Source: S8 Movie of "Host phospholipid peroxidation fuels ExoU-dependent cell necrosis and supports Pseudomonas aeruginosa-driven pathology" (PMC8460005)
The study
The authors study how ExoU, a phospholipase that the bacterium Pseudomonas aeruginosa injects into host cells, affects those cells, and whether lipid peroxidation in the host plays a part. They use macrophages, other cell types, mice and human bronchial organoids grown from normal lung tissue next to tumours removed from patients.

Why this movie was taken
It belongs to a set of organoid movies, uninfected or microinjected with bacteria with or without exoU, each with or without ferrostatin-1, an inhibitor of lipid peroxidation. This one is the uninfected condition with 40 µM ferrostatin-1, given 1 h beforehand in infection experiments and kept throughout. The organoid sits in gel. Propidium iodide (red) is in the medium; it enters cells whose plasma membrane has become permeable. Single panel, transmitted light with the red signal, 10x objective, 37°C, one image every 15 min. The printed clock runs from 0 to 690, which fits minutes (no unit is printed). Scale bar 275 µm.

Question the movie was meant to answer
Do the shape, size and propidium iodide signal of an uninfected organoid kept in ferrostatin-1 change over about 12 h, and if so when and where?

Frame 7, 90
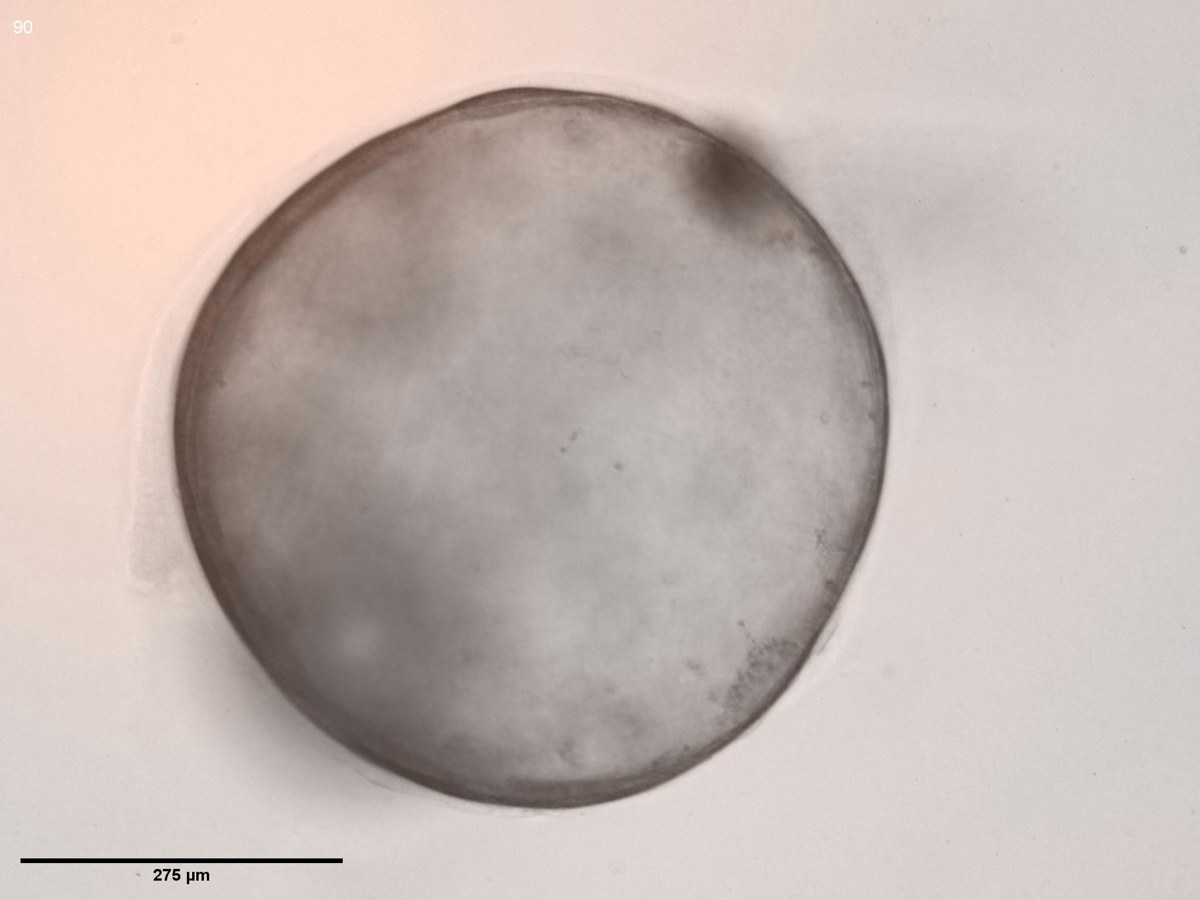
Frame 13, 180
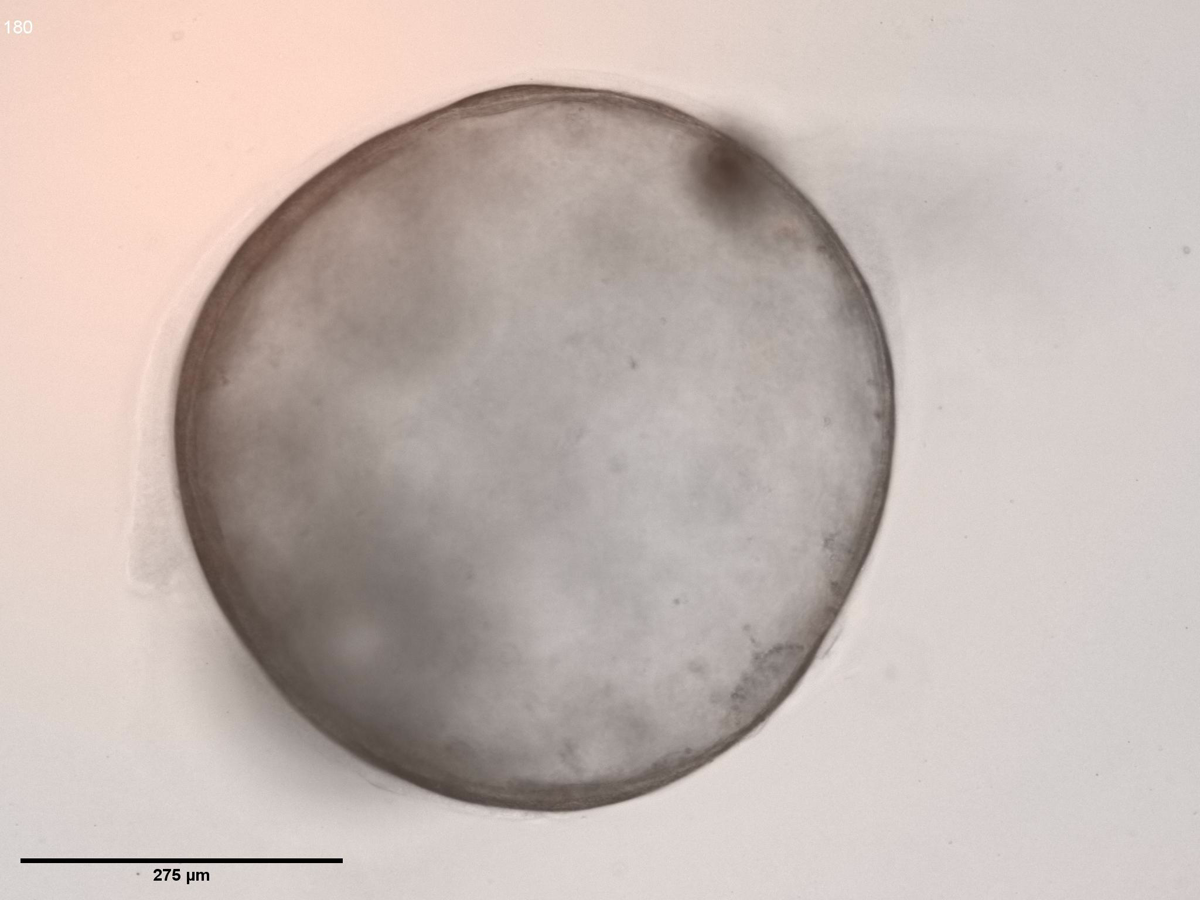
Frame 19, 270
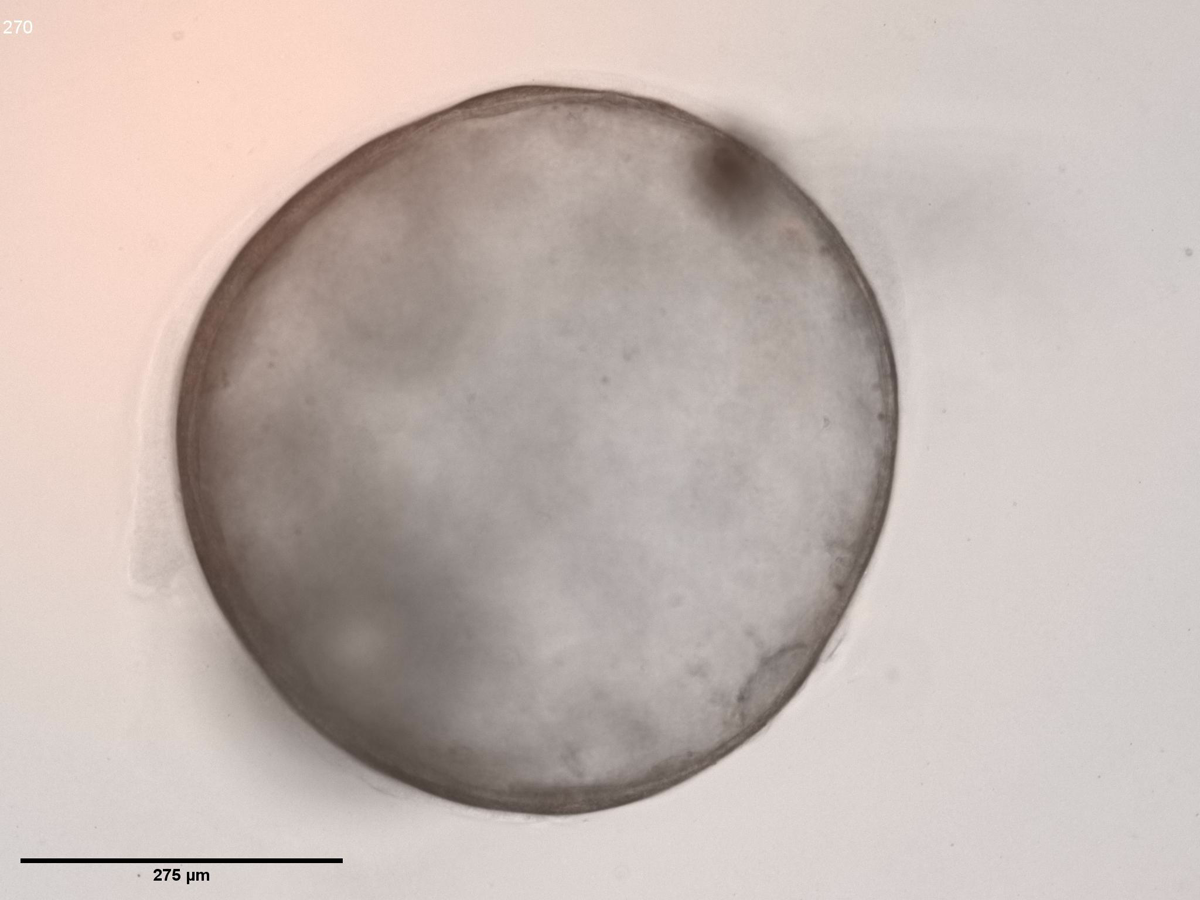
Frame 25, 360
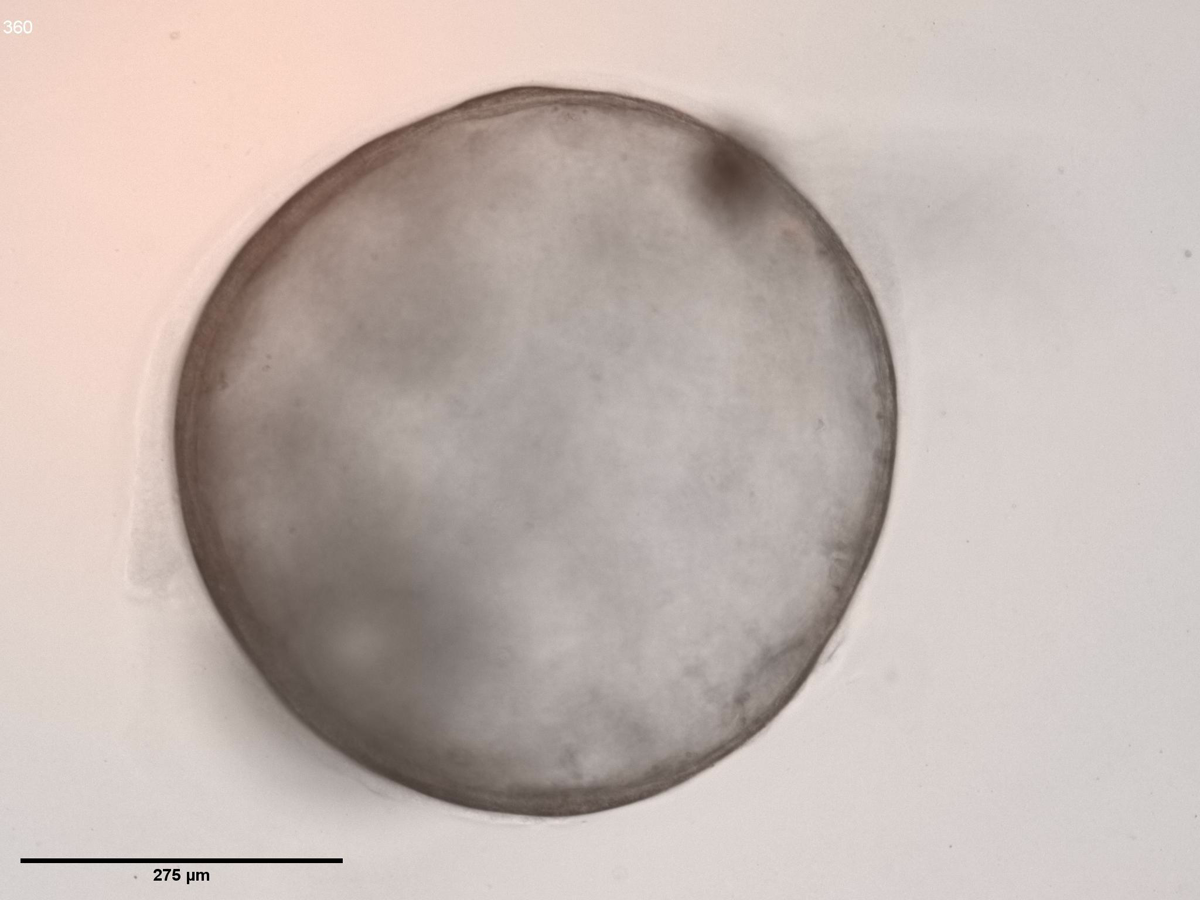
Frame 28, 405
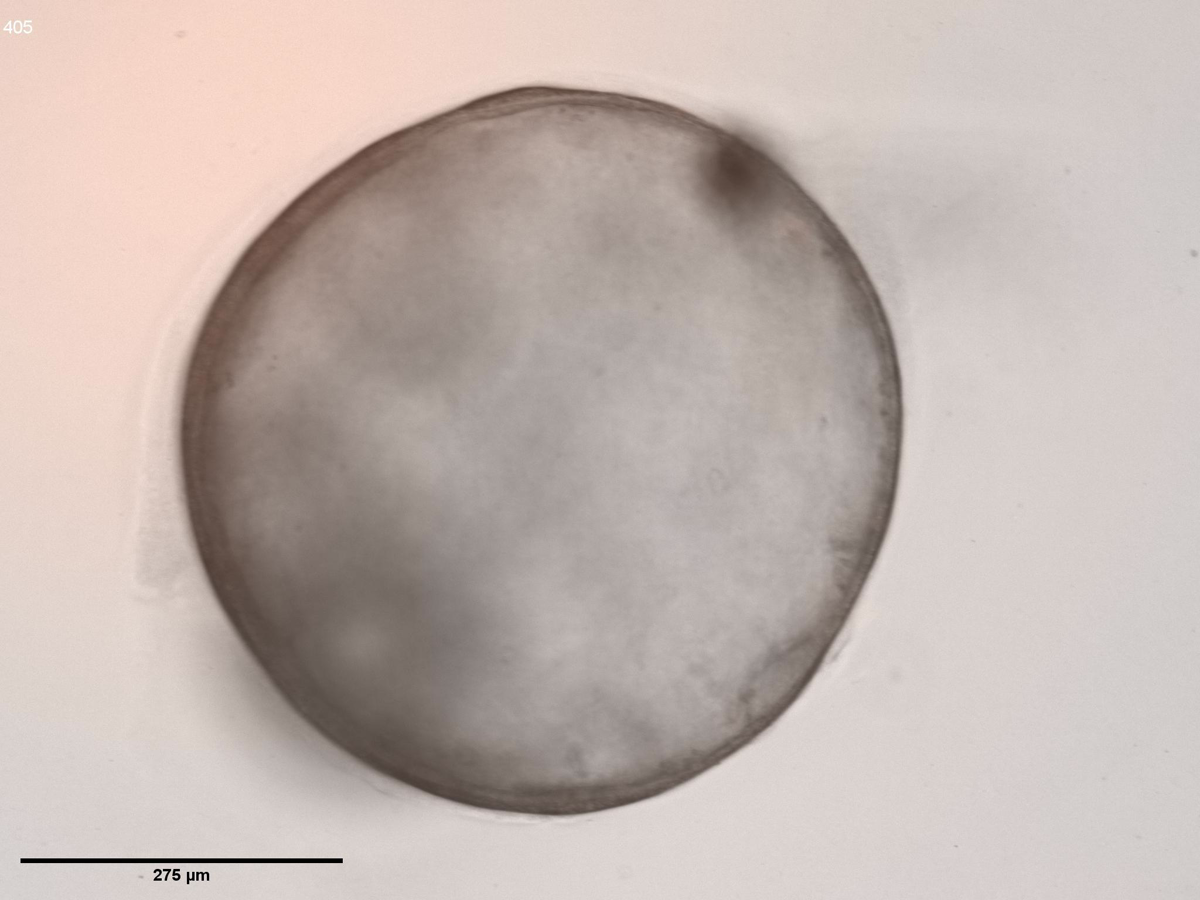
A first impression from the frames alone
Specks hang at about the depth of the in-focus wall for hours, suggesting a very viscous or gel-like lumen. Specks over the centre become sharp while the wall at the widest part is also sharp. One is a pale ring around frames 28-29, a compact curved mark in frames 31-35, and a ring again by 36-37, staying in nearly the same place. The top and bottom of a sphere this wide would lie far outside the focal depth expected of a 10x objective, so a sharp central speck should be inside the lumen. In watery fluid, cell debris would usually sink through that depth within minutes and beating cilia would stir it. Taking over an hour suggests mucus or another gel holding it, with little bulk flow. This was not considered in the notes, which treat the specks only as focus or debris. It bears on how freely injected bacteria could spread in such a lumen.

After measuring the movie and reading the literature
Debris creeps through a gel-like organoid lumen
Cell-sized debris that appears to lie inside one uninfected human airway organoid barely jiggles and takes about an hour or more to pass through the focal plane, unlike free particles in water, which suggests a mucus-like or tethering content but does not prove it.

A bronchial organoid is a hollow ball whose lining secretes mucus inward. The first reader noticed a small curved speck over the middle of this uninfected, ferrostatin-treated ball and argued that it sits in a thick lumen. No z-stack, bead or mucin test exists for this movie, so depth and material remain untested.

The speck is there: a faint ring around frames 25-29, compact at 31-35, then a blur and a faint ring again. It is one of eight specks or pairs that come into focus one after another from frame 1 to 42. They do not hang at one depth; each stays near focus for roughly 45-180 minutes and then fades. Four of eight clearly run from ring to sharp to dark blur by eye, but a numerical test of that order was not decisive.

Focus drift is the obvious artefact. Debris in the gel outside shows a small drift one way, steady until about frame 19, then back. Six of the eight specks come to focus while that drift was opposite or steady. The reader's own speck and the last one coincide with drift in the same sense, and the last could be drift alone. The outline is largely sharp and no cell mosaic shows over the centre, unlike S9, where the focus lies on the epithelial sheet. That favours specks inside the cavity, by inference.

The strongest test is sideways jitter. A free particle 4-8 um wide in water should wander 12-17 um per axis between frames. Four specks tracked with a wide search strayed by 0.4-2.1 um, gel debris by 0.25 um, while free diffusers implanted in the same images came back at 8 um or more. Two neighbours, G and H, failed the wide search because the tracker swapped them, though by eye they move smoothly. Free debris in watery fluid is therefore rejected. A mucus-like gel is the simplest cause; tethering to strands, a fold or an attached surface would give the same jitter.

S10 shows similar behaviour. S7 is suggestive; S11 and S12 had no trackable specks; S9 is focused elsewhere, though its ruptured organoid extrudes a rounded cohesive mass over hours.

The source paper reports only propidium iodide and collapse; Fig 4G shows stills of this organoid and nothing about its contents, and S2 and S4 Figs contain no organoids. Luminal mucus in airway organoids is documented in PMC10449475, and gel-like lumens were measured with beads in gastric organoids in PMC13598651. What is left is a passive hint from one organoid, a new case of a known kind.

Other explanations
(a) Debris tethered to strands, a septum or an infolded wall: fits low jitter and slow creep; no sheet or mosaic seen near the specks; not separable from a gel with these data; about 20%. The S10 disc could be such a fold or an inner cyst.
(b) Specks on a flattened or moving roof or floor: low jitter is expected for anything attached. In S9 a focused sheet shows a mosaic and a blurred outline, not seen here; about 12%.
(c) Focus drift past fixed specks: opposed by A/C and B, unlikely for F, G and H, possible for K and part of I; about 5% as sole cause. It would not remove the need for immobile specks.
(d) Free, neutrally buoyant debris in watery fluid: rejected by jitter; about 2%.
(e) Sensor dirt: excluded, specks come, go and move. Focus stacking: unlikely, rings and blurs remain.

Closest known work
PMC10449475 (opened, passages): airway organoids with EVOS M7000 and PI; Zinpyr-1 and electron microscopy show luminal mucus, more in cystic fibrosis than healthy, and Mabs-R bacteria in the mucus of a healthy organoid. Same: mucus in such a lumen. Differs: no mechanics or particle motion in the passages read.
PMC13598651 (opened, passages): injected beads in gastric organoid lumens, a confined viscoelastic hydrogel, viscosity measured. Same: gel-like lumen read from particle motion. Differs: stomach, beads, fast imaging.
PMC8647008 (opened, passages): ciliated airway organoids; the passages read give no luminal viscosity.
PMC10393179 and PMC7448433 (not opened, search listing only): bacteria in mucus of engineered airways; bronchosphere mucus.
Left as new: only the passive, low-jitter, slow-passage measurement from the debris of one bronchial organoid.

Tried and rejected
Whole-organoid detection mixed wall texture with specks; S7 automatic counts are contaminated the same way. A 5 px tracking window forced small steps, so tracking was repeated at 17 and 34 um: B, F, I and K unchanged, G and H swapped identity and failed, A/C swapped already at 12 px. Numerical test of one-way order by min/max before and after focus: not decisive. Ring radius to depth abandoned: aperture and illumination not given. First registration script failed, rerun.

